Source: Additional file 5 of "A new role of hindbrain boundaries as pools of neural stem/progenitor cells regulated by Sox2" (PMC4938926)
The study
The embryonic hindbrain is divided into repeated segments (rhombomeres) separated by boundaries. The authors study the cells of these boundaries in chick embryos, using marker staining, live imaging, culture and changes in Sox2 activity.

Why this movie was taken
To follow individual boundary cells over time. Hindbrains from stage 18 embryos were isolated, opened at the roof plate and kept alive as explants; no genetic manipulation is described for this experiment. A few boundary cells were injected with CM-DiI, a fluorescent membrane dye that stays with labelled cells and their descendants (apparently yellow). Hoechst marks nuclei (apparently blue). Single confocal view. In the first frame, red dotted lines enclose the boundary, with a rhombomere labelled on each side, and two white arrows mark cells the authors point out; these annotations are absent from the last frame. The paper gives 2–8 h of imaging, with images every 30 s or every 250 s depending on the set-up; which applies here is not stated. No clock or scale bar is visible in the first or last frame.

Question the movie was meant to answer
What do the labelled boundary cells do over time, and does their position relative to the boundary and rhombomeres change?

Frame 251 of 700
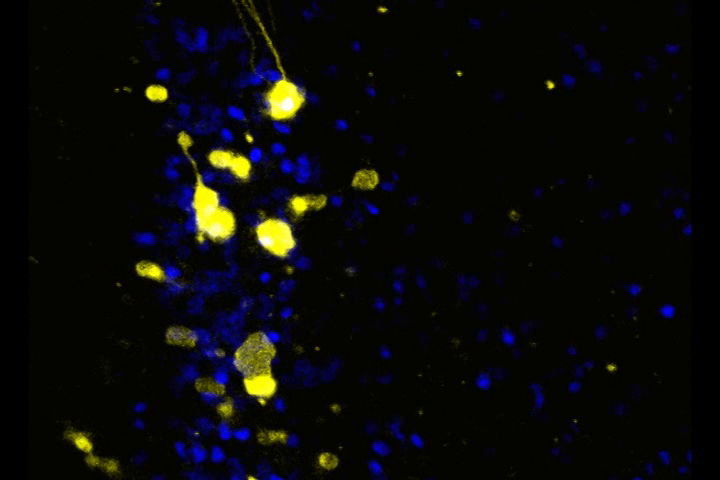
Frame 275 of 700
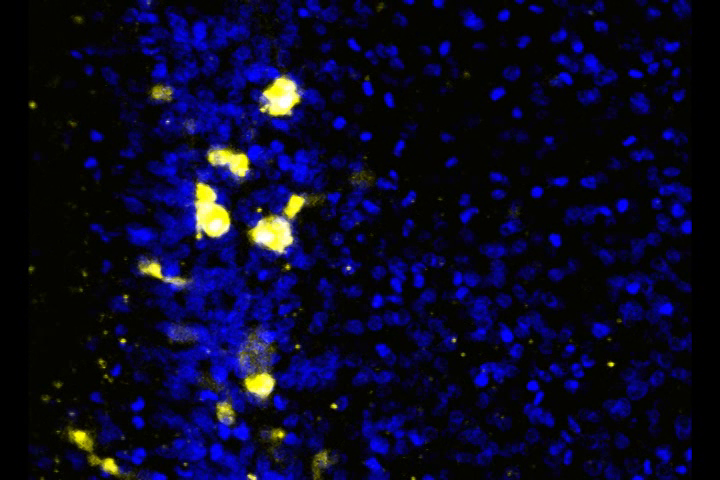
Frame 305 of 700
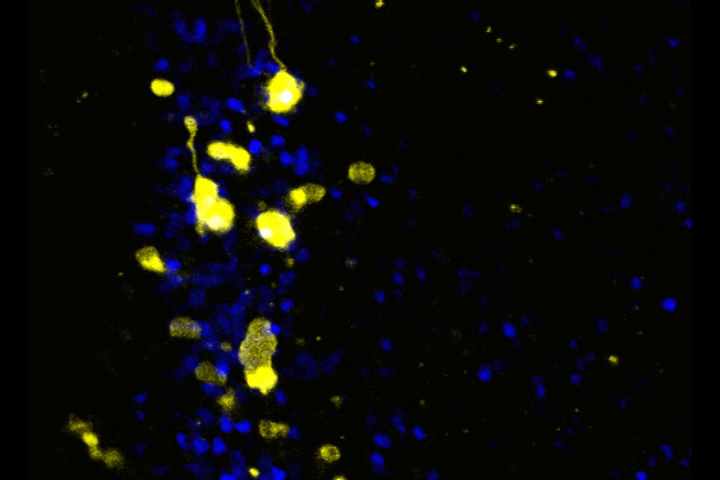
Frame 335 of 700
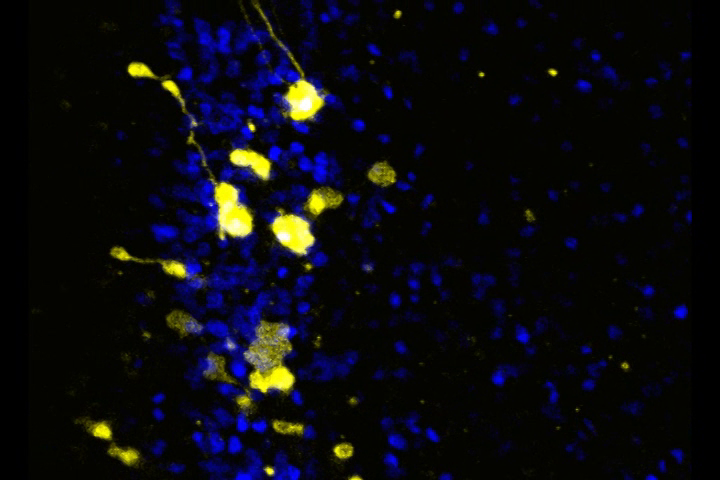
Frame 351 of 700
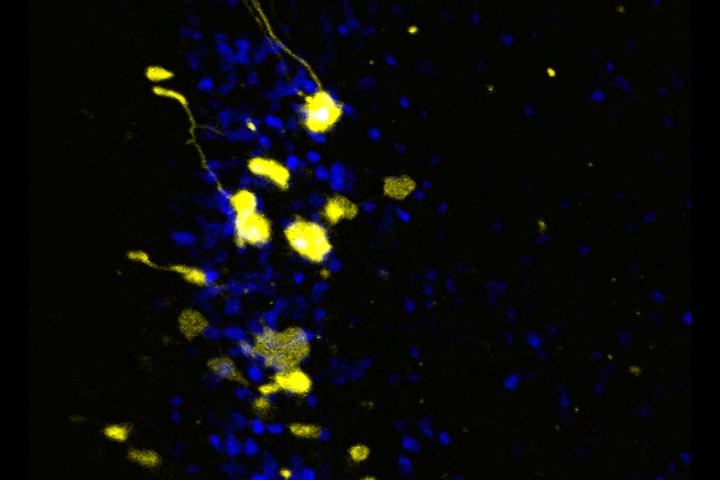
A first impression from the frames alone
Two initially separate round profiles become one smooth rod, the later 'short boundary cell'. Seen: from 1 to about 180 there are two distinct round profiles, one dimmer with a paler centre. They touch at about 200, look like a joined dumbbell at 220-251, and have one smooth outline by about 351 that lasts to the end. The notes treat the rod as a single cell and do not explain its origin. Inference: candidates are strong adhesion, overlap in projection, late daughters re-closing after incomplete cytokinesis, or true fusion. This rod later becomes the end point of one hairpin arm and of the pale bridge.

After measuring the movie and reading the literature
Two dye-labelled boundary bodies join into one outline
In one living chick hindbrain, the gap between a bright and a dim dye-labelled body closed over a few minutes while the dim one brightened, but the picture is too overexposed and shows too little depth to tell whether two cells merged.

Whether two cells merged cannot be decided from this movie. It has one optical plane, one membrane dye, clipped brightness and no usable count of nuclei. What can be checked is whether two bodies became one outline. In the single pair present they did.

The pair lies inside the boundary: a dim body with a bluish centre beside a very bright one. The brightness of the gap, relative to the dimmer body, is about 0.4 at the start, 0.56 at frame 181, 0.91 at 221 and 0.96 at 241, and the gap does not reopen by frame 699. The dim body brightens from 165 to 250. Fig. 3B carries time stamps for the same cells, from which I infer about 30 s per image and about four minutes for the steep part. Pair length is constant: the space fills, the bodies do not approach.

Focus changes a great deal. In a second touching pair the dim body reads 126 at frame 101 and 125 at 301, with field Hoechst also similar, while our gap goes from 94 to 244. So 1 of 2 such pairs equalised, and contact alone is not enough. The match has limits. Hoechst inside the pair is lower at 301, and a focus change at 171 briefly filled much of the gap before it reopened. Another labelled body nearby also grew by a quarter. I still judge focus alone unlikely, since the gap stays filled through refocusing.

Several results weigh against merger. A waist remains to the end, so 'one smooth outline' is too strong. Hoechst in this plane lies mainly in the dim body, so the bright one may be a process or fragment. One result weighs against my own preferred account: by eye the bright zone spreads from the bright side, but the measured edge moved back and forth. I put non-fusion readings (dye passage, overlap, or one cell joined below the plane) at about 65%, and merger at 6-8%.

The source paper prints the change without comment. Fig. 3Bj-o shows two bodies, then a rod, with a red arrow whose legend says such cells remain still. Its text discusses bridges between daughters moving apart. The nearest paper opened, PMC3102083, describes sister bridges that pass membrane label; PMC10353338 reports DiI passing between cells, and PMC8995095 chick neuroepithelial contacts that do not fuse. Neither other movie can test the event. It is one event of unknown cause.

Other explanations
1. Focus, gain or display alone: about 8%. For: field Hoechst varies from 1.4 to 34; the 171 blip; local Hoechst not matched at 301. Against: the gap stays filled through the whole refocus at 261-301 and to 699; the dim control body and lone cell are steady. The control is one body.
2. Membrane-dye passage between bodies that stay separate: about 25%, within the 65%. For: the dim partner gains dye beside a saturated one. Against: 1 other touching pair does not equalise; donor loss cannot be measured.
3. Bright body sliding or flattening over its neighbour: about 30%, within the 65%. For: constant length, waist. Against: no depth evidence; edge measure not monotonic.
4. One cell's process and soma joined below the plane from the start: about 10%, within the 65%. For: in-plane Hoechst mostly in the dim lobe. Against: the link is not seen at frame 1 (gap 0.41 of the dimmer lobe).
5. Uptake of a bright fragment by the dim cell: about 12%. For: little blue in the bright lobe. Against: never enclosed; it stays one end of the rod.
6. True merger of two cells, including sisters re-closing: about 8%. For: gap and dim lobe reach the partner's (clipped) level and no gap returns to 699. Against: two nuclei not shown, no mixing marker, waist persists, no division seen for this pair.
Unidentified: about 7%.

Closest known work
Nearest opened: PMC3102083 (passages). Zebrafish epiblast sisters keep membrane bridges for hours and pass membrane-tethered protein along them. Same: persistent link and membrane-label transfer. Differs: long tethers between cells moving apart, earlier embryo, no joining into one outline. What is left as new: only that one labelled pair in chick hindbrain closes its gap into one outline, cause unknown.
PMC10353338 (passages): DiI can pass to unlabelled cells and label dead ones. Same: dye gain without fusion. Differs: tumour cells, days.
PMC8995095 (passages): lateral protrusions of chick spinal cord neuroepithelial endfeet meet and slide; authors argue they do not fuse or pass mitochondria. Differs: thin protrusions, not cell bodies.
PMC10911165 (passages): later boundary-cell study with CM-DiI; no joining in the passages read.
PMC7142149 (abstract only): neural progenitors need abscission machinery.
Searches for fusion or rejoining returned no matching case in chick neural progenitors; the search covers titles and abstracts only.

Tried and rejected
Bleaching or gain drift as cause (lone-cell area and dim control steady). Focus as the whole cause (101/301 comparison and the 275 excursion), with the limits listed under observation. Lobes moving together (length constant). Blur from any saturated neighbour (control pair keeps its step). Tried without a result: advancing-edge measure, not monotonic; a dark membrane line after joining, hidden by clipping; nuclei in the rod, confounded by unlabelled cells in the same layer; Hoechst pattern correlation with frame 101, about 0.87-0.89 at most of 251-301 but also 0.87 at 201, so it does not single out matched focus. Automatic tracking failed after 511 when a pale bridge joins the mask; later frames were re-measured at a higher threshold.

